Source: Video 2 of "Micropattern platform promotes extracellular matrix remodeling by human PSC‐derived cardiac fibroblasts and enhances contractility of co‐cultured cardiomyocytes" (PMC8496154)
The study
The authors differentiate human induced pluripotent stem cells (line iPS-DF19-9-11T) into cardiac fibroblasts and cardiomyocytes, and culture them alone or together on soft 10 kPa PDMS on which extracellular matrix is printed in defined shapes. They examine cell behaviour, matrix and heart-cell function.

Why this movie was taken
It is one of a set of time-lapse movies of cardiac fibroblasts cultured alone on different matrix layouts: an unpatterned Matrigel monolayer, separate lanes, and a 15° chevron pattern. This one is the lane condition: Matrigel lanes 30 µm wide, running top to bottom in the frames, with no printed matrix between them. The cells had been attached for 1 day before imaging. Single-panel, greyscale transmitted-light view (the paper calls it bright field); no fluorescent marker is shown. The time-lapse lasted 13 h; the 131 frames would then be about 6 min apart (inferred, not stated). No clock is printed. Scale bar 100 µm.

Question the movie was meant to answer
How do cardiac fibroblasts move over time when the matrix is offered as narrow lanes?

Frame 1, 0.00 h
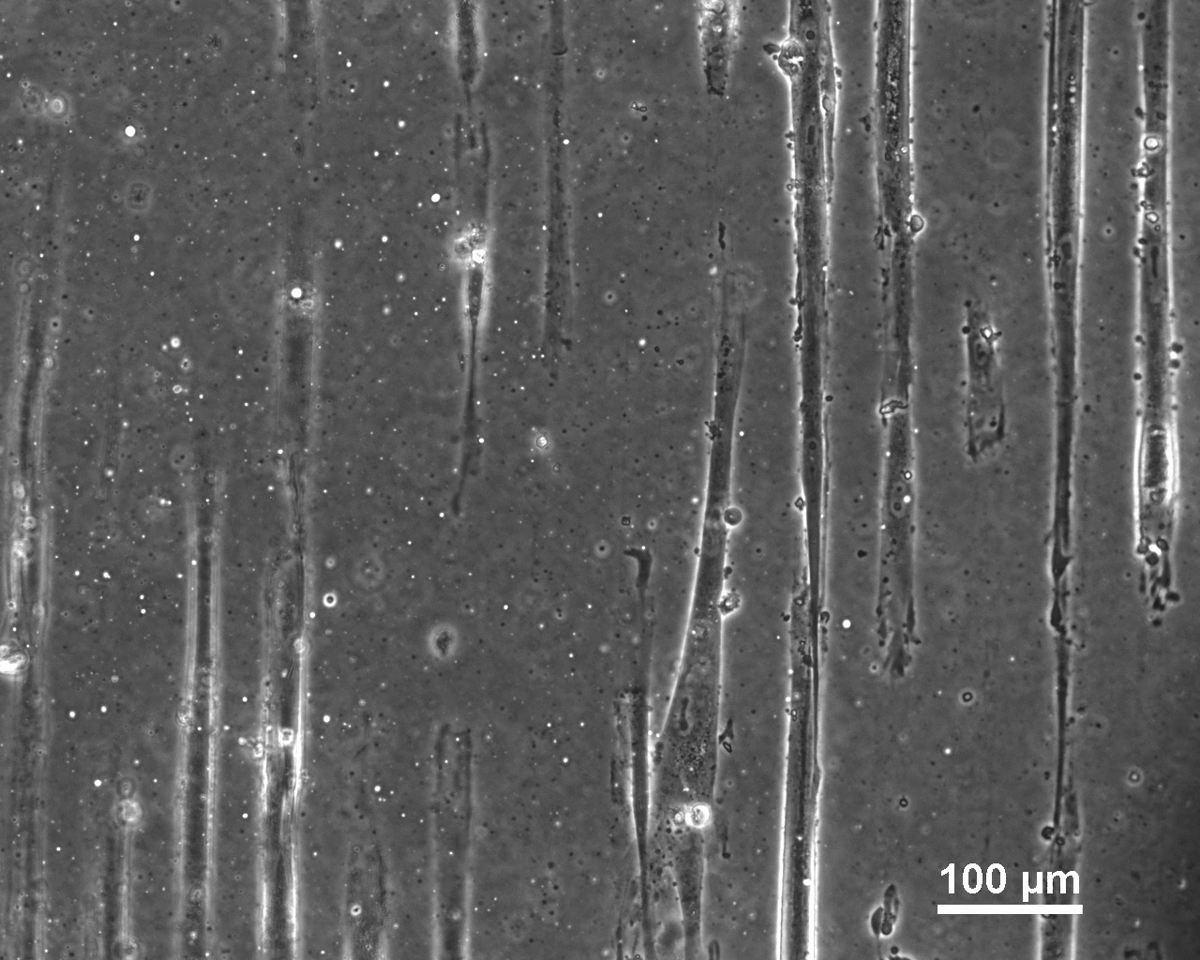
Human iPSC-derived cardiac fibroblasts are attached to soft PDMS, where 30 µm Matrigel lanes offer the ligands their integrins bind and the gaps between were left unprinted. A fibroblast normally crawls by pushing out an actin-driven lamellipodium, anchoring it through new adhesions, pulling with actomyosin and releasing its rear. A lane about as narrow as the cell should suppress sideways protrusion and leave two opposing ends, so movement becomes nearly one-dimensional. The movie tests whether cells then travel along lanes, reverse, stall when they meet, or cross the gaps.

After a day of attachment, the fibroblasts are already polarised by the pattern: they form long, parallel strips, many hundreds of micrometres long and probably several cells end to end, since borders are hard to resolve. Some strips end bluntly with two prongs along the lane edges, suggesting adhesions concentrated there; others taper into thin processes that could be trailing tails or exploratory extensions. Long stretches of lane seem unoccupied, leaving room to migrate. Confinement is not perfect: right of centre, a broad cell or group leans from one lane toward its neighbour with a smooth, inward-curved edge, as expected of a contractile cell pulled taut between anchor points. Direction of travel cannot be read from one frame.

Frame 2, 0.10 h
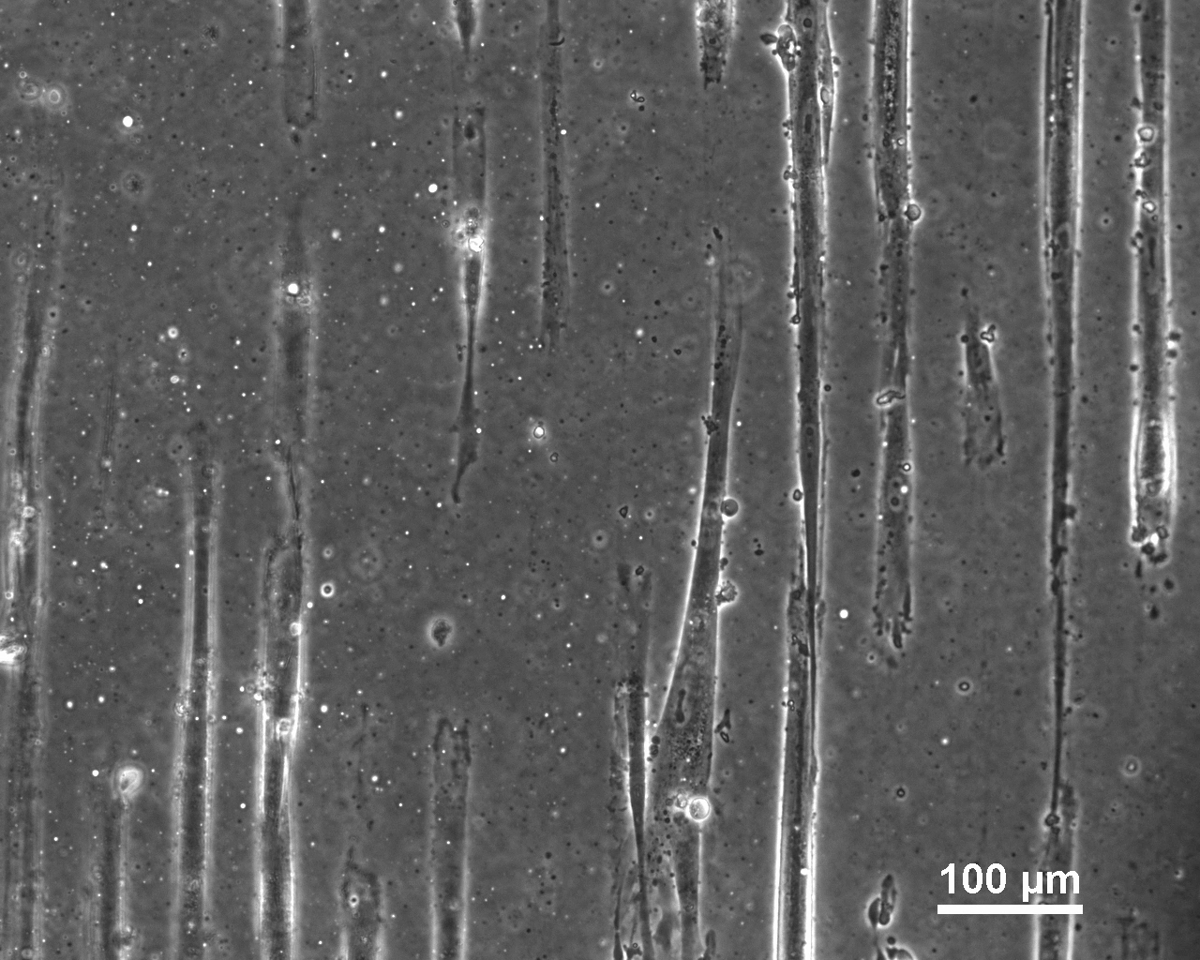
The fibroblasts are already remodelling their ends within one interval, while the spans between stay anchored. Allowing for the whole field's slight drift, the hook-tipped process beside the leaning group has drawn back roughly 20 µm toward its cell and now ends in two faint stubs. Either a trailing tail has let go, so that stored actomyosin tension pulled it in, or a probe is being withdrawn; one step cannot separate these. The strip in the far-right lane has also shortened at its lower end, with small remnants where its tip had been, probably membrane or adhesion residue.

Other ends advance. The short isolated cell pushes its lower end down by about 15 µm while its body and upper end shift the same way by a similar amount, so it may already be travelling rather than only stretching. Low in the far-right lane, a blunt end climbs by roughly 10 µm. Retreat and advance both run along lane axes, supporting one-dimensional movement. These steps are large for fibroblasts if only 6 min passed. The leaning group keeps its taut curve, so its anchors are holding.

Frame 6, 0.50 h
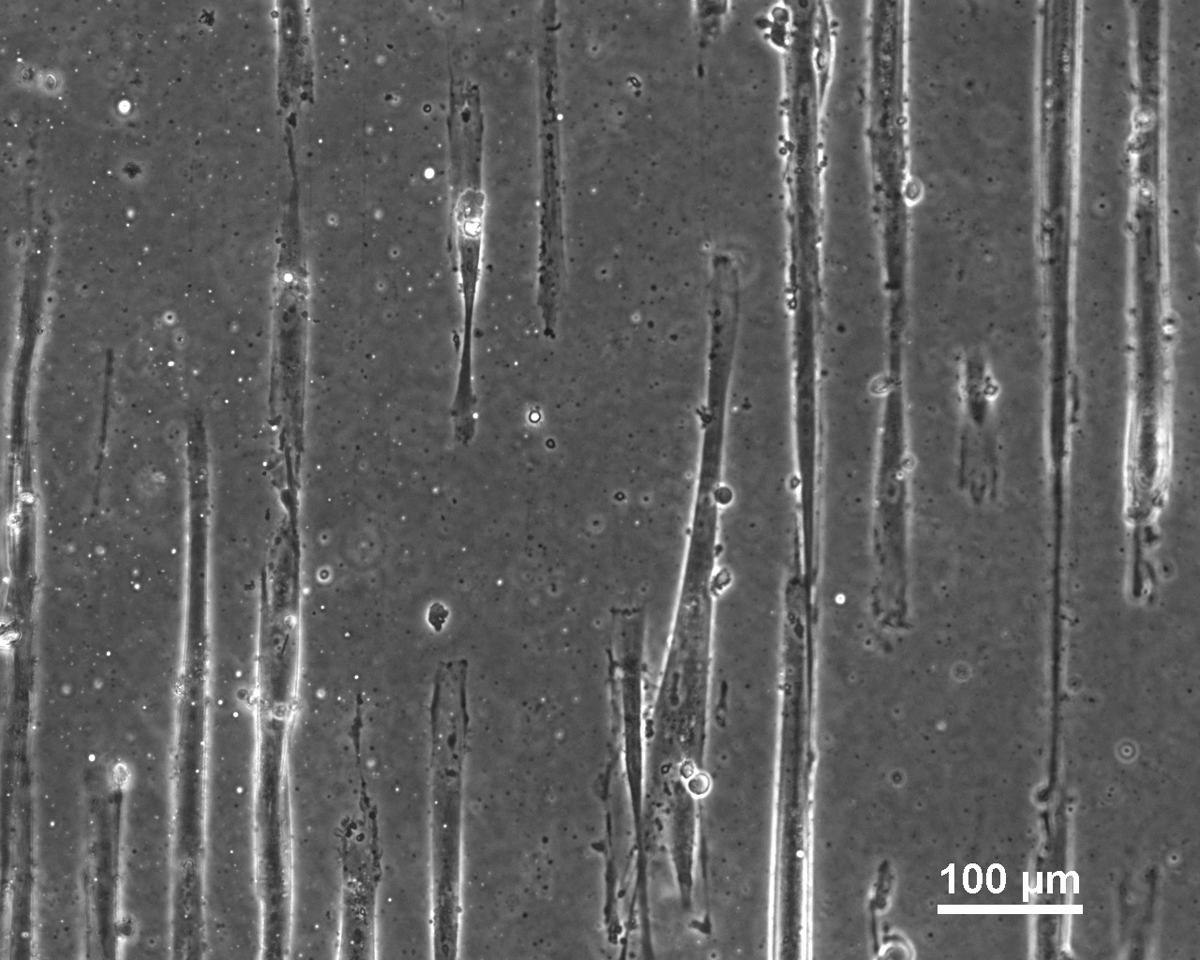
The fibroblasts are now showing net migration, not just tip remodelling. Corrected for drift, the short isolated cell shifts about 35–45 µm down its lane: its rear draws forward, mostly in one step between 0.3 and 0.4 h, while its two-pronged front advances, so extension and release are coupled, at a rapid pace if frames are 6 min apart. Two lanes left of the leaning group, another pronged front climbs steadily by roughly 30 µm, with leading edges along both lane borders and a recessed middle, suggesting that adhesions at the borders guide the protrusion.

Other ends keep retracting. Farther up that same lane, a cell with a bright, rounded body loses about 30 µm from its long lower process while the body stays put, so retraction alone does not mean travel. Beside the leaning group, the process that was hook-tipped at the start briefly pushes its two stubs forward, then withdraws by about 40 µm overall, and the group's upper tip shortens by some 30 µm, although its taut curve persists.

The far-right strip now extends two prongs over the lane it had vacated, so its earlier shortening was a temporary retraction, perhaps a protrusion–retraction cycle.

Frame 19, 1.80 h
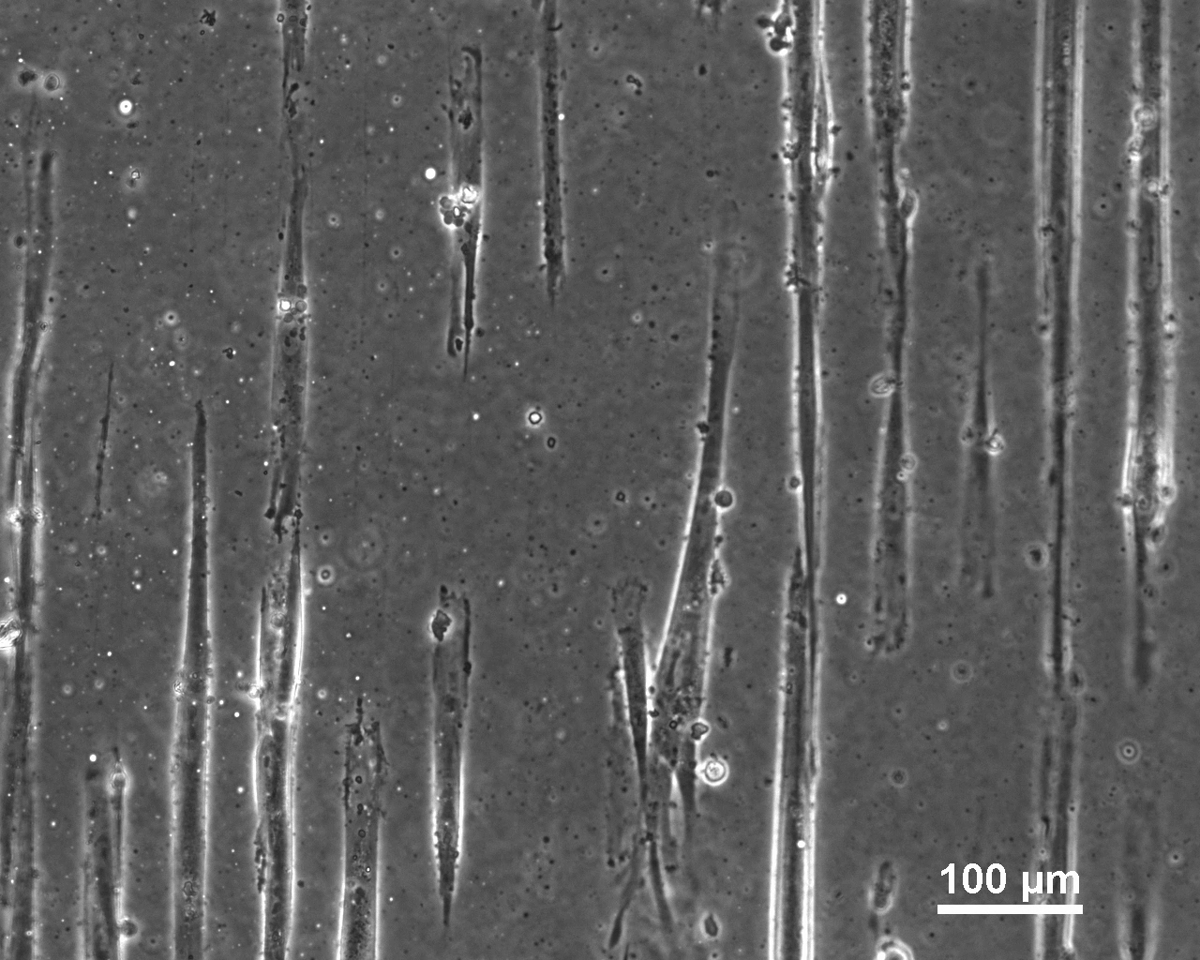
The fibroblasts now separate probing from travel: protrusions come and go, and a cell moves only when the opposite end follows. In the cell with the rounded body the two ends take turns. The lower process pushes about 40 µm down its lane until about 0.9 h while the upper end draws in by 35–40 µm; then the lower process retracts roughly 90 µm while the upper end advances about 60 µm. This looks like a polarity reversal, with the old front becoming the tail, perhaps as Rac-driven protrusion and Rho-driven contraction trade ends.

The pronged front noted earlier climbs another 50 µm, past a clump of debris, and its tapered tail comes into view, drawing up slowly. Beside the leaning group, a cell extends a thin sheet about 75 µm, then withdraws most of it; the group's taut edge holds.

The short isolated cell roughly doubles in length, extending over ground it had vacated as well as ahead, so its upper end was not simply a passive rear. Apart from the leaning group, movement remains along the lanes.

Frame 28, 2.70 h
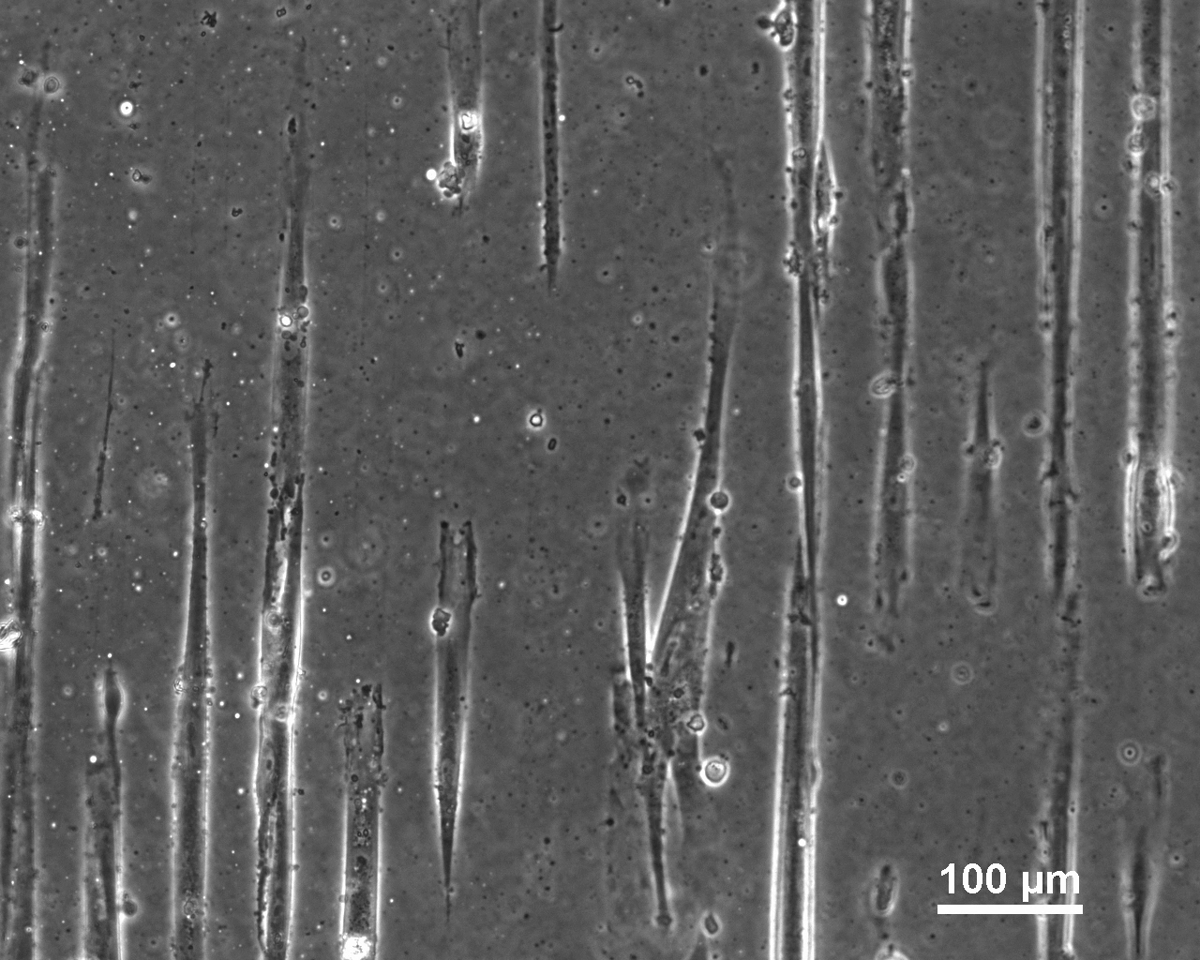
The fibroblasts are now moving in two phases: the front advances steadily, while the tail holds and then lets go abruptly. Apparently continuing its reversal, the rounded-body cell runs up its lane. Its tail holds until 1.9 h, recoils about 50 µm by 2.0 h, then draws in another 60 µm or so more gradually, while the bright body itself climbs about 55 µm and the granular clump it carried lags behind at the rear. This fits stored actomyosin tension outlasting rear adhesions. The pronged front climbs about 45 µm with its tail almost fixed, so that cell is stretching and probably loading tension for a similar release.

The short isolated cell shows the same sequence: its upper process draws in about 70 µm, fastest near the end, while its blunt lower end holds or edges forward, restoring downward polarity.

The leaning group keeps its taut curve, but loses one lower leg and extends a faint process about 60 µm upward. Beside it, a narrow protrusion shoots up and withdraws within about 20 min: another probe without travel.

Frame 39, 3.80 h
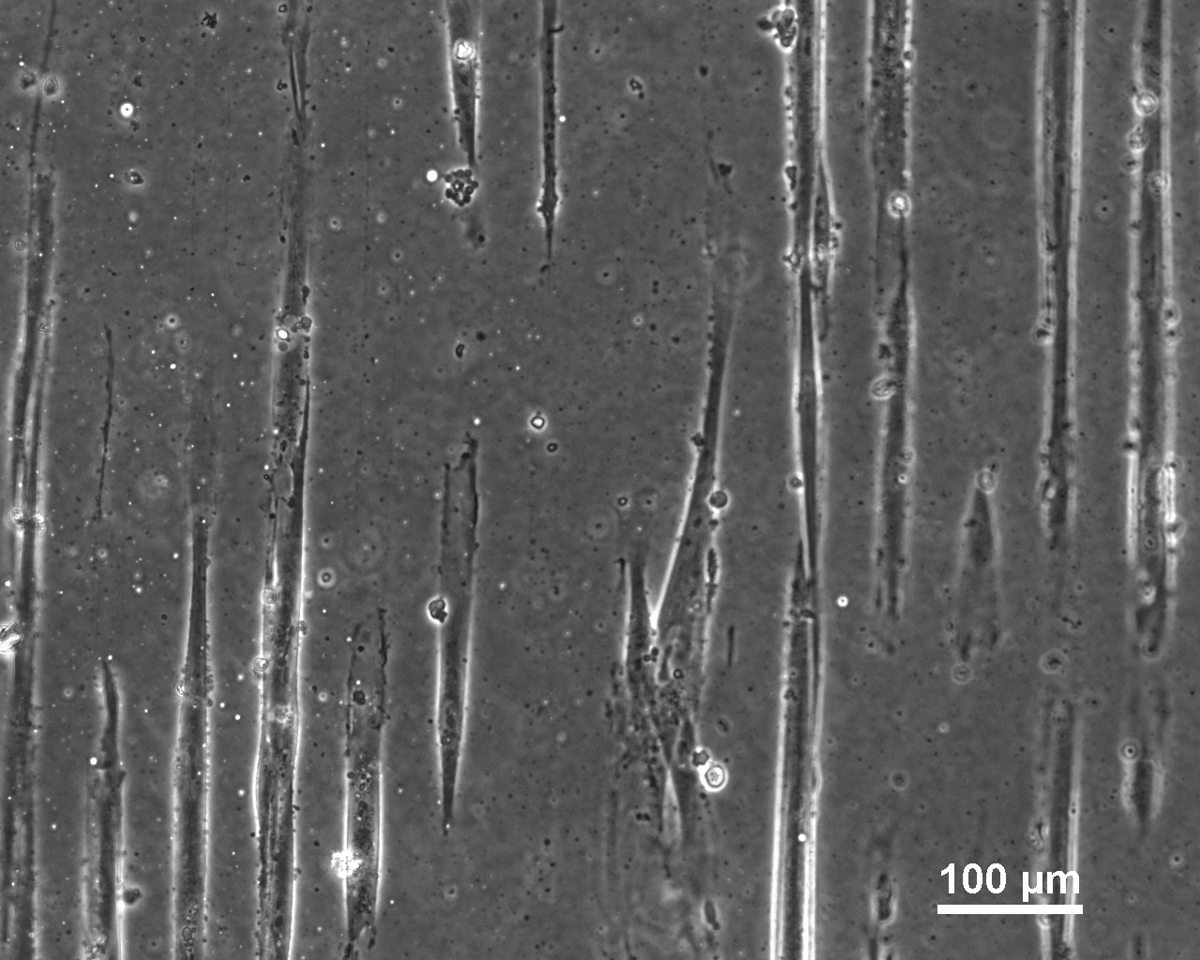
The fibroblasts bear out the stretch-then-release cycle: the pronged cell I suspected of loading tension advances about 55 µm with its tail pinned, then the tail slips roughly 40 µm in the last 12 min. The short isolated cell does the same downward, its front edging forward about 30 µm and its rear snapping in some 65 µm within 12 min, between 3.5 and 3.7 h. Failure of rear adhesions under actomyosin pull probably sets the timing.

Cell contacts along lanes are also changing. In the lane left of the far-right one, two cells joined by a thin process come apart, opening a gap of about 100 µm; active repulsion or simple retraction could explain it. In the far-right lane, a strip end and a cell climbing from below close from about 115 to 25 µm, setting up a head-on encounter.

The leaning group keeps its taut edge, but the notch between its two arms has risen about 45 µm since 0.5 h, so the arms now touch or overlap along more of their length. Its left arm loses its lower leg, and that arm's upper end probes, then withdraws.

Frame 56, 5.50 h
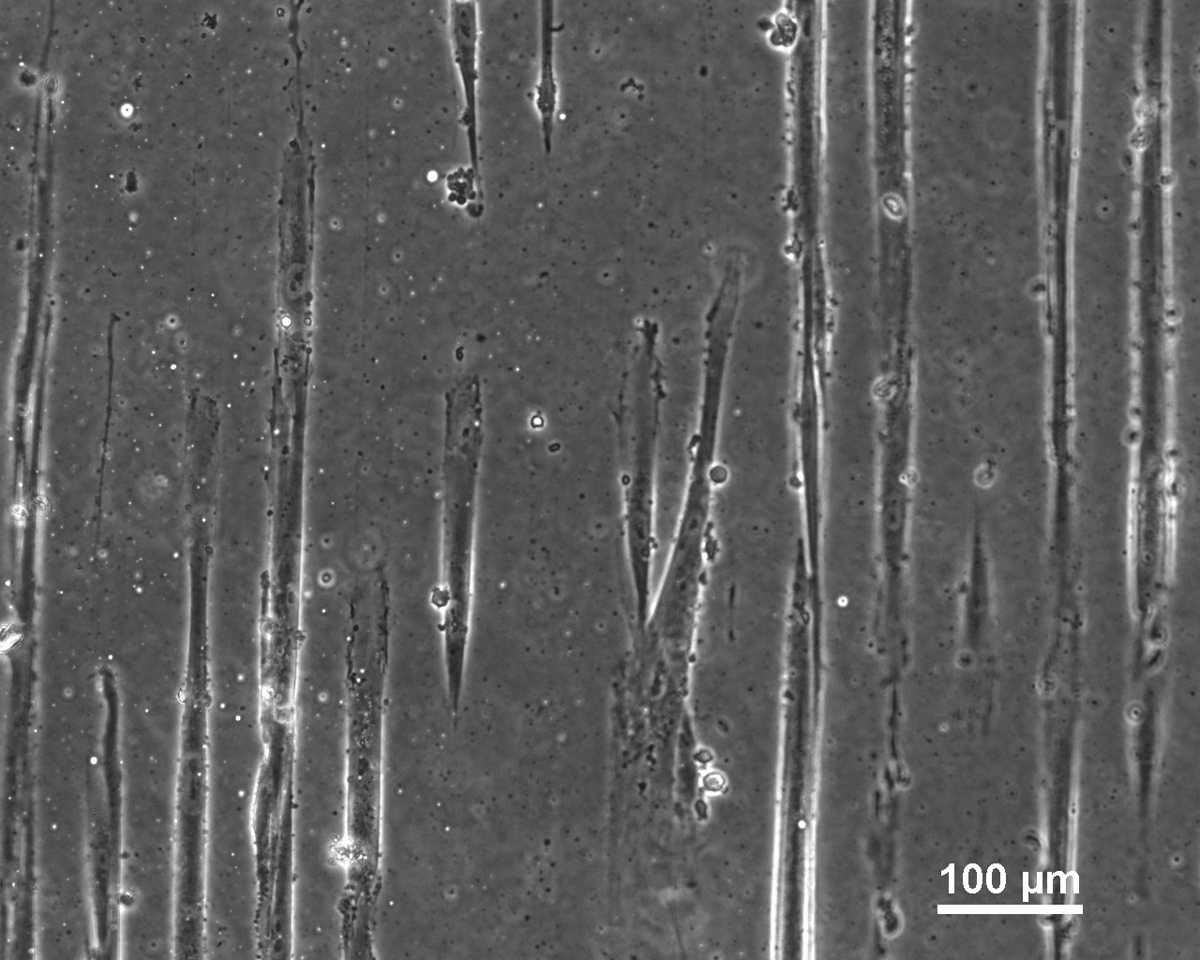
The fibroblasts now meet end to end rather than staying apart. In the far-right lane the strip and the cell climbing from below close their gap, and one lane over thin sheets spread back into the roughly 100 µm gap. The lane just left of the short isolated cell also becomes nearly continuous as its strip extends down and a cell sends a process up by more than 100 µm. Refilling shows that the earlier gap was temporary, arguing against lasting repulsion, although whether junctions form cannot be seen.

The leaning group is partly resolving into two lanes. Its left arm sends a thin process up by about 4.4 h, then broadens it into a pronged front some 165 µm above its starting point, while the group's lower legs withdraw. A sharp V now joins the two arms, probably with tension pulling on shared lower anchors.

The pronged cell repeats stretch and release: its front advances about 40 µm, mostly while its tail is pinned, and the tail then snaps up about 55 µm between 4.8 and 4.9 h.

